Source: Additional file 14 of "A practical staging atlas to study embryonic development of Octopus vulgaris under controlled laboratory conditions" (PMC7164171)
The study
The authors incubate egg strings of the common octopus without the mother, in a tank system with circulating artificial seawater at 19 °C. They describe each embryonic stage and look for simple signs by which the health of living embryos can be judged.

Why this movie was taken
It is a live view of one embryo at Stage XI, during organogenesis, inside its egg. No genetic change, drug treatment or fluorescent marker is described for it; the colours are those of the egg and embryo under ordinary light. The egg case (chorion) is transparent and drawn out into a stalk. At this stage the embryo lies on a large external yolk, and the retina is pigmented. Single panel. Eggs of this species are about 2.5 mm long and 1 mm wide. There is no scale bar or clock, and the frame interval and playback speed are not stated for this movie; the microscope used for it is not stated either.

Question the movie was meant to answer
Do the embryo and its external yolk sac move or change shape inside the egg, and if so, where and in what pattern over time?

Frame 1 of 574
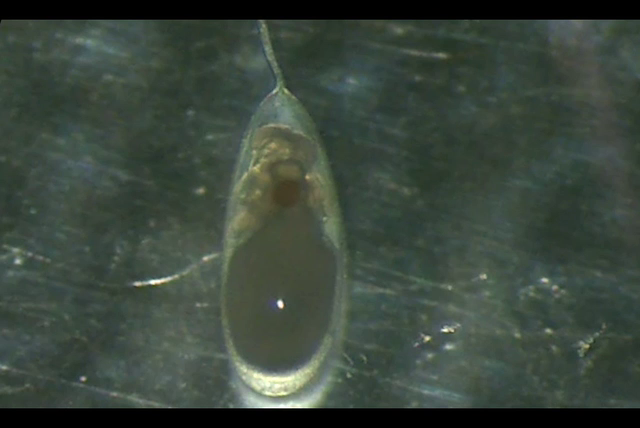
A Stage XI octopus embryo is building its organs while still living off a yolk reserve larger than itself. Its body occupies the stalk end of the chorion, with the rounded mantle probably nearest the stalk. Below it, the reddish-brown disc is an eye whose retina has begun to make pigment; only one eye shows clearly, so the embryo is probably seen from the side. The small swellings beside and beneath the eye are probably arm rudiments ringing the junction with the yolk sac.

The external yolk narrows toward the head and fills most of the rest of the egg. In cephalopods generally, a thin cellular envelope encloses this yolk, with a blood space and contractile cells. Its waves of contraction are known to move fluid before the hearts take over circulation, and they probably help to mix the surrounding perivitelline fluid. The movie tests whether such contractions occur here, and where they travel.

At this moment the yolk sac has a smooth, taut-looking outline with no constriction. A pale, grainy crescent separates the dark yolk from the chorion at the end away from the stalk; it could be a fluid-filled space under the envelope or perivitelline space. One frame cannot show whether the sac is resting or between contractions.

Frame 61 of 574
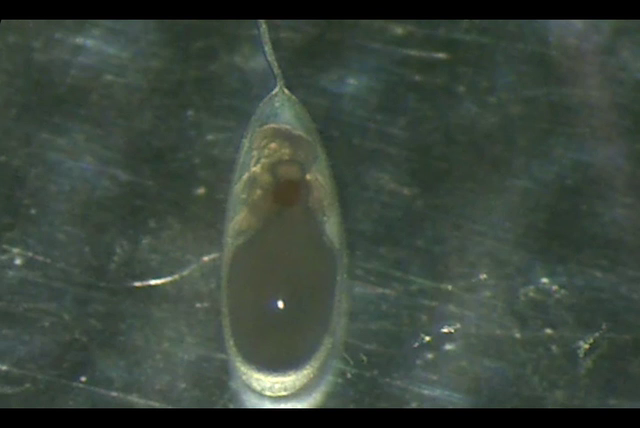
The embryo is nearly still, but its yolk sac is not quite at rest: the flank beside the larger arm swellings is slowly drawn inward. There the pale gap between yolk and chorion, very thin at the start, widens gradually over the lower middle of the sac by about 20 µm, taking the egg as the usual 1 mm wide. The change is smooth, without a twitch, and fits contractile cells in the yolk envelope slowly gaining tension along that side, or the sac leaning slightly away from it.

The far end stays where it was, so the pale crescent keeps its depth, and the opposite flank does not move measurably. No ring or notch crosses the yolk. The eye shifts by only a few micrometres, too little to tell a tilt from stillness.

The sac is probably between stronger contractions. Such a quiet spell is not evidence of poor health.

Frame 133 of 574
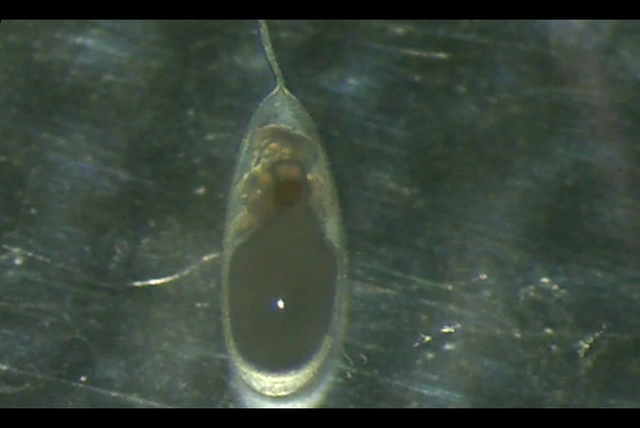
The yolk envelope begins a distinct local contraction at the end of this interval, just below the arm crown on the flank opposite the larger arm swellings. For most of the interval a small, rounded, translucent lobe lies there between the pale wedge and the yolk. Then, within about ten frames, the wedge widens over the lobe's place and the yolk edge becomes a sharp shoulder with a notch above it. So quick a change, after a long still period, looks like a patch of contractile cells tightening together and letting fluid or soft tissue fill the space.

The flank beside the larger arm swellings keeps drifting inward, by a further 15 µm or so, without any such jump. The lower part of the opposite flank and the end crescent do not change.

A slow turn of the embryo could bring a new contour into profile, but the eye hardly moves and the notch is too abrupt for that to be likely. Whether this contraction will travel cannot yet be said.

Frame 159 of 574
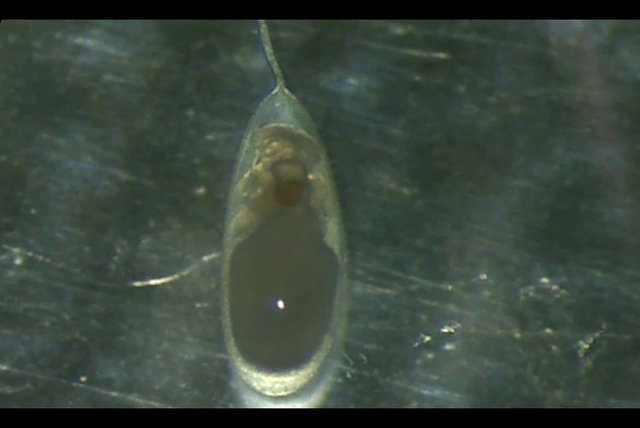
The yolk envelope keeps tightening below the arm crown opposite the larger arm swellings, and the notch deepens and creeps a little way from the head. The yolk edge there is pressed in by about another 20 µm as the pale wedge grows longer. The lower part of that flank and the end crescent have not yet responded.

The head region now moves too. The eye begins to shift away from the swelling flank, and the mantle edge and the lowest arm swelling move slightly toward the stalk, each by 15 µm or less. Soft yolk or fluid displaced by the squeeze may be pushing the body that way, although the body wall could also be contracting.

A roll of the whole embryo is a weaker explanation, since a roll should alter the flank at every level together. The advance of the notch hints at travel away from the head, but so far covers too short a distance to establish a wave.

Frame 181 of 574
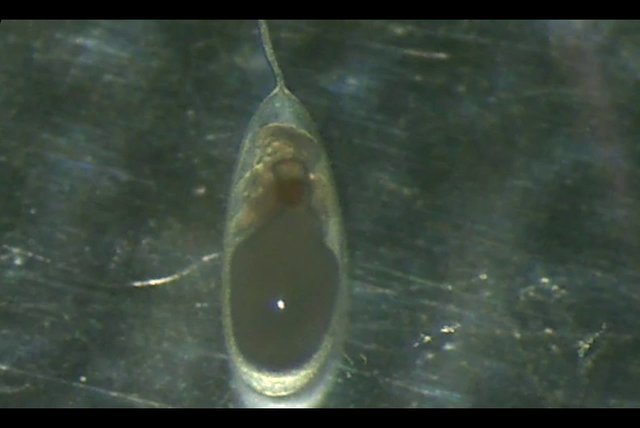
The yolk sac starts to bulge just beyond the notch, so the squeeze below the arm crown is now pushing soft yolk along the flank opposite the larger arm swellings. Here the middle of that flank moves outward by about 20–25 µm, narrowing the pale strip beside the chorion, while the notch above deepens slightly. The outer edge of the bulge appears first near the notch and then lower down, as expected if a contraction were driving yolk ahead of it. The grainy layer near the end crescent is still thick and unchanged.

The swelling flank moves inward a little more, so part of the change could be a sideways lean of the sac. The mantle and arm swellings also ride farther toward the stalk, by about 10 µm, and the eye shifts by a similar amount away from the swelling flank. The embryo is therefore being moved by, or moving with, the sac.

The far end has not moved. The sequence from notch to bulge makes a travelling deformation the best reading, though only its start is visible.

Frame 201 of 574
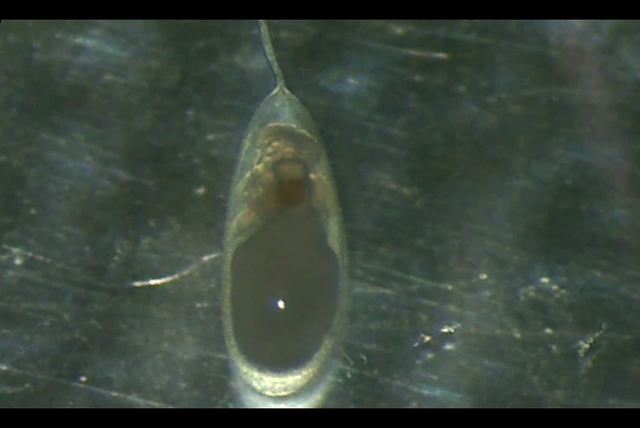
The bulge of yolk travels farther along the flank opposite the larger arm swellings and is just reaching the lower sac. Its outward edge now lifts the lower flank by about 10–15 µm, and at the end of the interval the grainy layer beside the end crescent begins to thin as the yolk presses into it. Behind it the notch below the arm crown starts to fill, which fits the first patch of contractile cells relaxing as activity moves on.

The swelling flank is drawn in a little more, and the mantle is at its closest to the stalk so far. The eye has moved roughly 30 µm from its starting position, away from the swelling flank. A lean of the whole sac may therefore contribute, but a lean should move each level of the flank at once, and here the lower level follows the middle.

The end crescent still keeps its depth, so the displaced yolk has not arrived there.

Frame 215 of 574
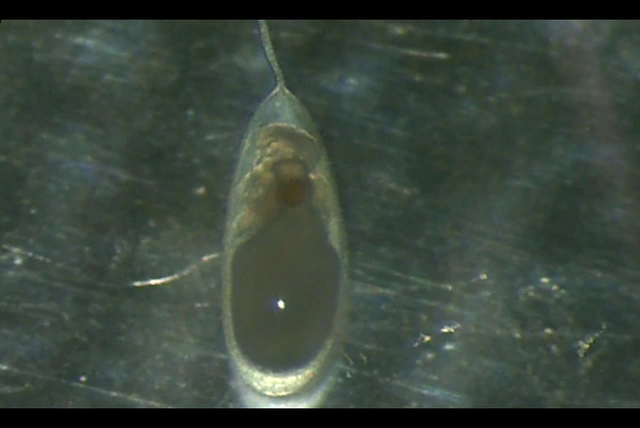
The travelling bulge sweeps into the lower flank opposite the larger arm swellings. The yolk edge there moves out by about 30–40 µm in this short interval, pressing the grainy layer into a thin taper and ending the blunt step in which it had finished. At the same time the notch below the arm crown largely fills. This order, notch first, then middle flank, then lower flank, is what a contraction passing along the yolk envelope away from the head would produce by pushing soft yolk in front of it.

The swelling flank is still drawn inward and changes little, so the bulge is one-sided. The eye has stopped shifting and the mantle begins to settle back from the stalk, so the lower sac is changing while the head is almost steady. That argues against a simple rock of the whole embryo.

The end crescent is not yet shallower in the middle of the far end.

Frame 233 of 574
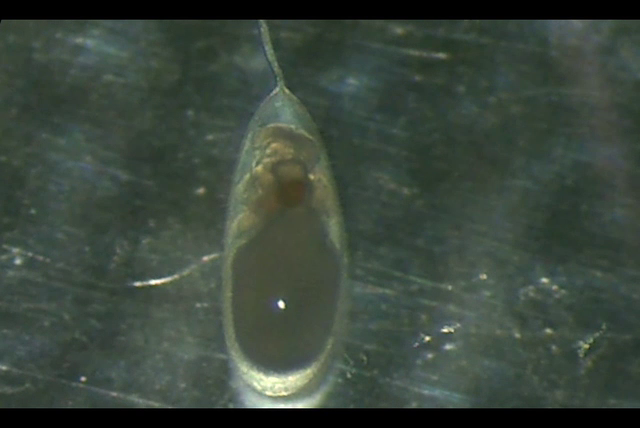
The yolk sac is now bulged along the whole flank opposite the larger arm swellings, and the leading edge of the bulge is turning the corner toward the end crescent. The grainy layer on that lower flank stays pressed into its thinnest taper, and the notch below the arm crown has gone. Contractile cells near the head have probably relaxed, while those farther along are becoming active.

The swelling flank lies at its most inward position, with the pale gap beside it wide from just below the arm swellings to near the far end. Yolk shifted toward the bulging side would leave such a gap, so the whole sac leans as well as deforms.

The mantle and the lowest arm swelling move back from the stalk, by roughly 5–10 µm, as the notch disappears. The eye holds its shifted position. The settling of the body together with the passing of the notch suggests that the sac pushes the embryo, though contraction of the body wall could add to it.

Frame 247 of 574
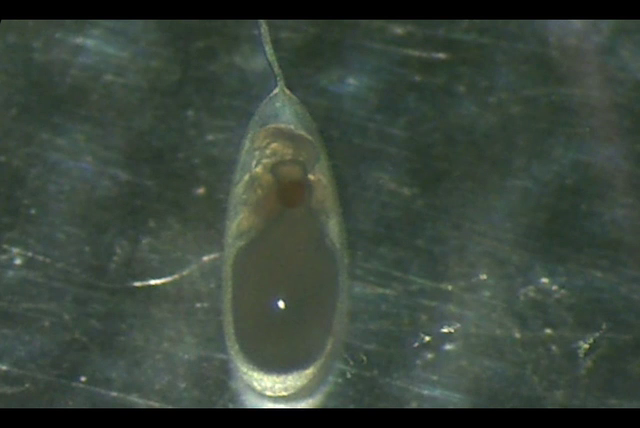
The bulge reaches the far end of the yolk sac. On the side away from the larger arm swellings the yolk presses farther into the end crescent, and the middle of the far end begins to advance, by about 10 µm. Nearer the head, the same flank is already retreating from the chorion. The front and the rear of the bulge therefore both move away from the head, as a travelling wave should, and a simple lean of the sac would not shift one level outward while another came back.

The swelling flank remains drawn in along its length, leaving a wide pale gap. Its grainy layer shows no change of its own, and the thin taper on the opposite lower flank persists.

The mantle and arm swellings continue to settle away from the stalk while the eye holds its shifted position. Contractile cells of the yolk envelope are the likely drivers; the moving outline shows the travel, but not the contraction itself.

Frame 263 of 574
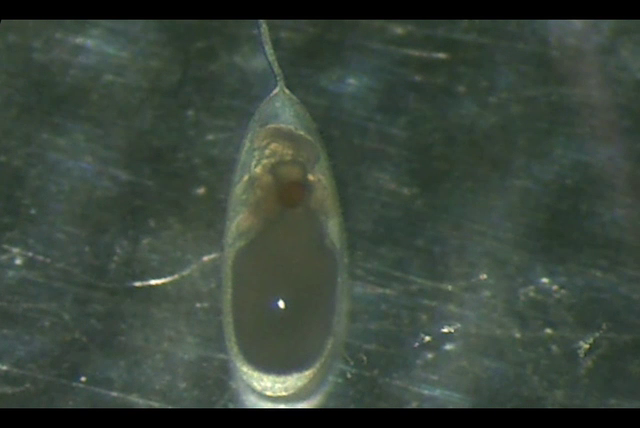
The wave of yolk displacement is rounding the far end. The yolk presses another 10 µm or so into the end crescent, while the upper and middle flank opposite the larger arm swellings return almost to their earlier position. With the swelling flank still drawn in, the middle of the sac becomes clearly narrower as the far end lengthens, which is how soft yolk of nearly constant volume should behave when its wall tightens around the middle.

At the lower corner of the swelling flank the yolk edge has just begun to move outward. The bulge is therefore probably starting to pass to the other side, although the shift there is still only about 10 µm. The grainy layer on the opposite lower flank stays thin.

The pale wedge below the arm crown becomes slightly clearer as the flank beneath it falls back. The eye and mantle move by only a few micrometres, so the body takes little part at this moment.

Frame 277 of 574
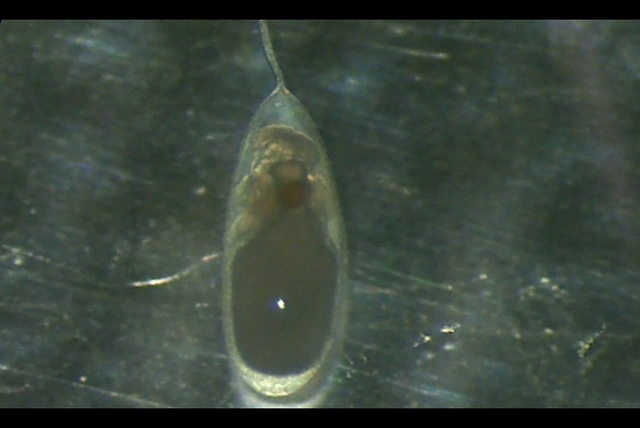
The yolk sac is still deforming strongly, now at its far end. The yolk presses about 10 µm farther into the end crescent, so the crescent is shallower than at the start, and the far end looks broad and blunt. The middle of the sac is narrow, about 40 µm less than at the outset. A tightening wall would drive soft yolk toward the far end in this way, although exchange with depths hidden in this single view cannot be excluded.

The lower flank opposite the larger arm swellings has begun to fall back, and its grainy layer starts to thicken again. On the swelling side the lowest part of the yolk edge moves outward by another 10 µm or so. The bulge is thus leaving one side and arriving on the other.

The upper swelling flank stays drawn in, and the eye and arm swellings hardly move, so the change belongs to the sac and not to a turn of the embryo.

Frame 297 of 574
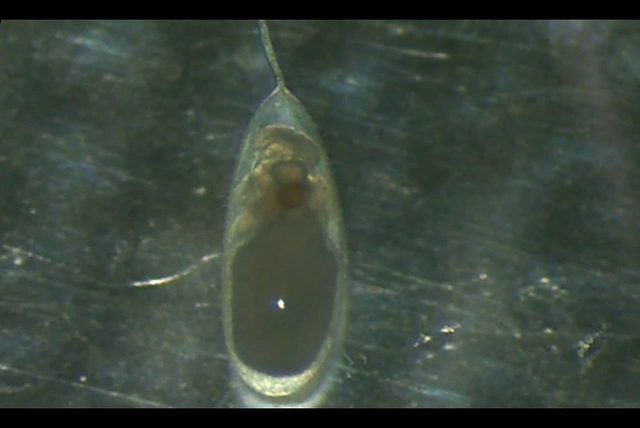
The bulge of yolk reaches its greatest extent at the far end and then passes toward the flank with the larger arm swellings. The end crescent is at its shallowest shortly before the end of the interval, about 30 µm less deep than at the start of the movie. On the opposite lower flank the yolk falls back from the chorion, so the grainy layer thickens and again ends in a step. That step is therefore the resting form returning after the wave has gone by, and need not mean a fresh squeeze.

The lowest part of the swelling flank moves outward by about 20 µm, while its upper part stays drawn in. The displacement has now run down one flank, across the far end and onto the other.

The eye and arm swellings remain nearly still. A sideways lean of the whole sac cannot explain the outcome, because the two flanks and the far end change in sequence and the sac as a whole stays narrow.

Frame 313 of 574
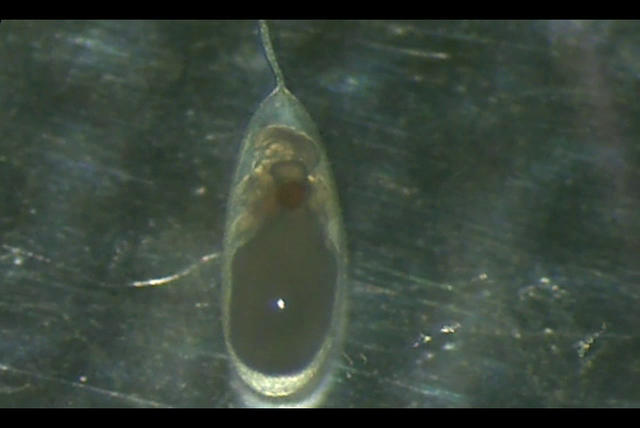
The wave of yolk displacement climbs the flank with the larger arm swellings, moving toward the head. On its lower part the pale layer thins and the yolk bulges toward the chorion by a further 10–15 µm, ending in a small step near the end crescent. Higher up, the same flank is still drawn in, so its outline slants. The opposite flank is back at its resting position, with a thick grainy layer ending in a step, and does not move outward again.

The far end starts to withdraw from the end crescent as the bulge leaves it. The order of events fits contractile cells acting in turn around the sac, each pushing soft yolk on to the next stretch, where fluid or thin tissue is squeezed out of the gap.

A sway of the sac would move the upper and lower parts of the flank together. Here only the lower part moves, and the eye is steady.

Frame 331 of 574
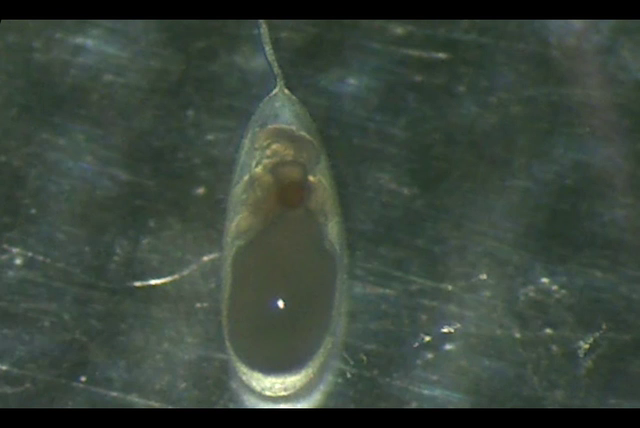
The bulge climbs farther up the flank with the larger arm swellings. The yolk edge near the middle of the sac now moves outward by about 20 µm, while the stretch just below the arm swellings is still drawn in and only begins to follow. The flank therefore slants outward away from the head, and the boundary between its drawn-in and bulged parts is moving toward the head.

At the far end the yolk withdraws by about 10 µm and the end crescent deepens again. On the opposite flank the step in the grainy layer persists, unchanged, but the pale wedge below the arm crown becomes fuller, pressing the yolk in slightly there. That wedge could mark renewed tension near the arm crown, or soft tissue displaced by movement elsewhere.

The eye and the rounded tissue beside it move by only a few micrometres. The embryo rides on a sac whose shape is changing beneath it, and a roll explains little of what is seen.

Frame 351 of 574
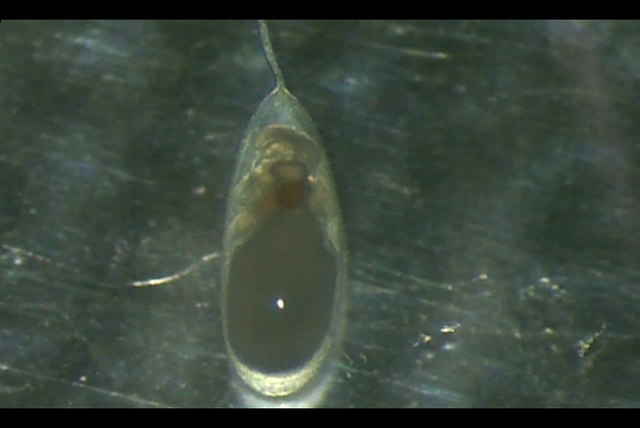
The wave of displacement passes the middle of the flank with the larger arm swellings. The yolk edge there moves outward by 20 µm or more, straightening the slant, and the pale layer thins progressively closer to the arm swellings. The stretch nearest the swellings has only begun to move. This flank is therefore being released from below upward, and the displaced yolk is returning toward the head.

The sac widens again as this happens, recovering more than half of the width it had lost, while the far end withdraws and the end crescent approaches its original depth. Soft yolk driven to the far end is evidently spreading back along the sac.

The opposite lower flank keeps its thick grainy layer and step without measurable change, so it is at rest and not squeezing yolk across. The eye is steady. The sequence from lower to upper flank again favours a wave in the yolk envelope over a sway.

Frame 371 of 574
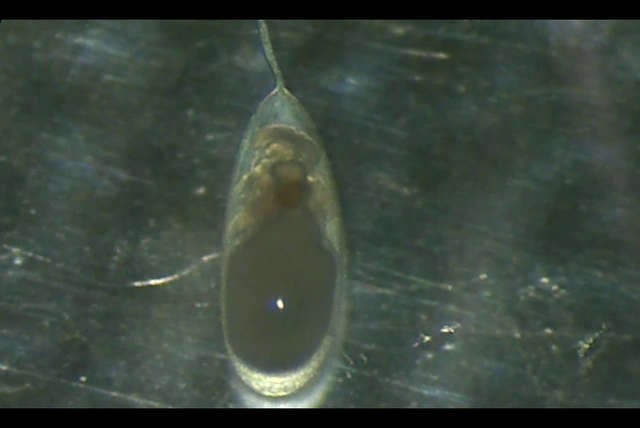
The bulge arrives just below the arm crown on the flank with the larger arm swellings, completing its passage around the visible edge of the sac. The yolk there moves outward by about 25 µm, closing most of the pale gap, and the lowest arm swelling is carried toward the chorion by nearly 10 µm. The sac is as wide as at the start and the end crescent has almost regained its depth.

The eye now moves back toward the swelling flank, undoing part of its earlier shift. It returns as the sac recovers, which fits a head moved passively by the yolk beneath it, although a small roll would look similar.

On the opposite flank the wedge below the arm crown is full and the yolk beside it scooped, but the lower step does not change. Over one pass the displacement has run from the arm crown down that flank, across the far end and up to the arm crown again. This is a travelling deformation, even though no complete ring is seen.

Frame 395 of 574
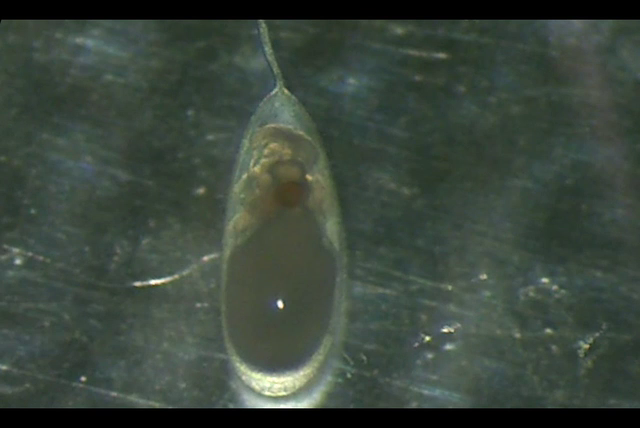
The yolk sac is recovering after the wave. On the flank opposite the larger arm swellings, the full wedge below the arm crown shrinks and the scooped yolk edge beside it fills out by about 15–20 µm, as if contractile cells there were slackening. The lower part of that flank, with its blunt step, does not change.

On the swelling flank the upper and middle yolk still lies close to the chorion, where the bulge came to rest. Its lowest part has begun to draw in again, by about 10 µm, so the recovery starts at the end the bulge left first.

The eye and the rounded tissue beside it move back toward their starting positions, by about 5–10 µm, with the outline of that tissue becoming clearer. This follows the sac's return and may be passive, but a slight roll or body contraction remains possible. The end crescent is back to its original depth.

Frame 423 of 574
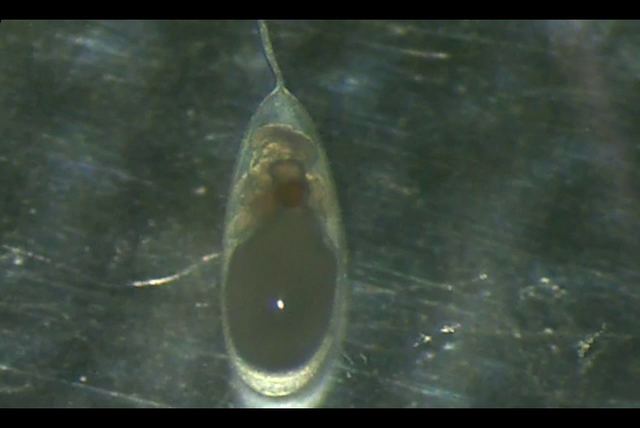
The yolk sac enters a quieter phase, with the flank beside the larger arm swellings slowly drawing in again. The pale layer thickens by about 10 µm along its lower part and also, more noticeably, just below the lowest arm swelling, while the middle of the flank stays close to the chorion. This is a slow return after the bulge and no abrupt notch accompanies it. Contractile cells may be regaining tone, or the sac may simply be settling.

On the opposite flank the yolk edge is at rest: the wedge below the arm crown is slim, with the small translucent lobe visible beside it again, and the step lower down is unchanged. That contour closely resembles the one before the notch first appeared.

The eye has come back to within about 10 µm of where it began, and the mantle edge moves only slightly. The end crescent keeps its depth. So far the sac has gone through one large, slow deformation and returned nearly to its starting shape.

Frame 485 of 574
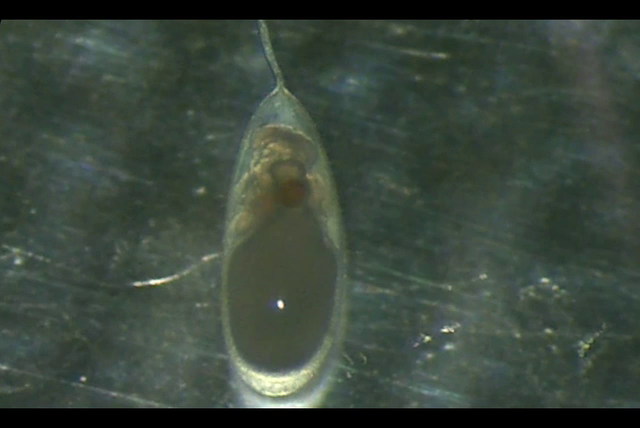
The yolk sac stays quiet apart from a slow inward drift of the flank with the larger arm swellings. The pale layer, thin along the middle of the sac, thickens by about 20 µm into a more even band, and the small step near the end crescent smooths out. The lower flank had begun to draw in before, so the drift spreads from the far end toward the head. The same slow movement filled the opening of the movie, which makes it look like a regular preparatory or recovery phase of the sac.

It could reflect contractile cells gradually gaining tension, or yolk settling toward the other side.

The opposite flank and the far end do not move, and the eye shifts by only a few micrometres away from the swelling flank. A small roll could add to the thickening, but the change is confined to one side and mainly to one level. No notch, ring or travelling bulge appears in this interval.

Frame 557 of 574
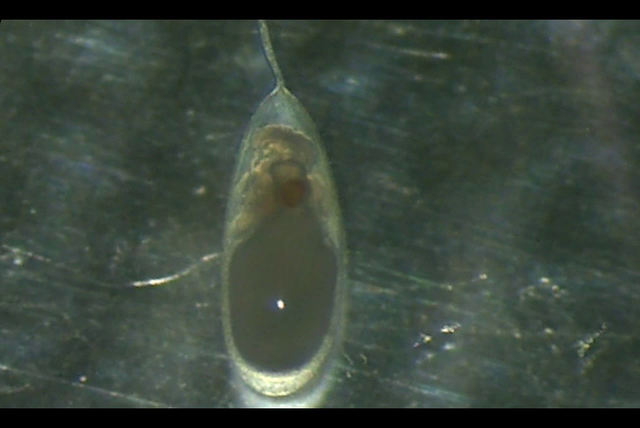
The flank with the larger arm swellings continues its slow inward drift while the rest of the embryo is still. The pale layer there thickens by a further 10–15 µm over the middle of the sac, which becomes slightly narrower. The movement is smooth, and the outline now closely matches the one seen shortly before the notch appeared earlier. If the sac repeats the same cycle, it should be near the point where a new contraction begins below the opposite arm crown.

That has not happened in this interval: the wedge there stays slim, with the translucent lobe beside it, and the lower flank keeps its blunt step throughout. The lowest arm swelling, eye and mantle move by less than about 5 µm, and the end crescent keeps its depth.

The long pause between large deformations suggests that the envelope's contractile cells recover slowly between waves. Slow drift of the sac inside the chorion could look the same from this one view.

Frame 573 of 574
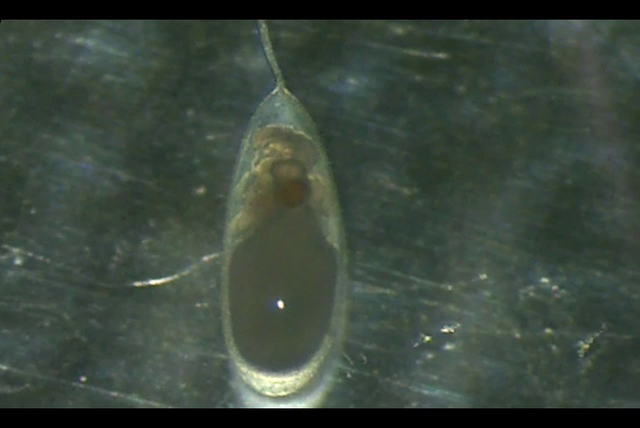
The yolk envelope starts a second contraction just below the arm crown opposite the larger arm swellings, in the same place as the first. Within about ten frames the translucent lobe disappears, the pale wedge widens and the yolk edge becomes a sharp shoulder with a notch. The sharpest part of this change comes about 435 frames after the first, and the sac's outline closely matches the outline then. This points to a recurring contraction with a preferred starting place.

The lower flanks, the end crescent and the eye have not yet responded, just as before. The movie stops before a second bulge could travel, so whether it does is not shown.

Over the whole movie, then, one wave of displaced yolk ran from that notch down the flank, across the far end and up to the other side of the arm crown, followed by a slow recovery and the start of another. The embryo's head moved with it by about 30 µm at most. The underlying contraction is inferred from the moving outline.

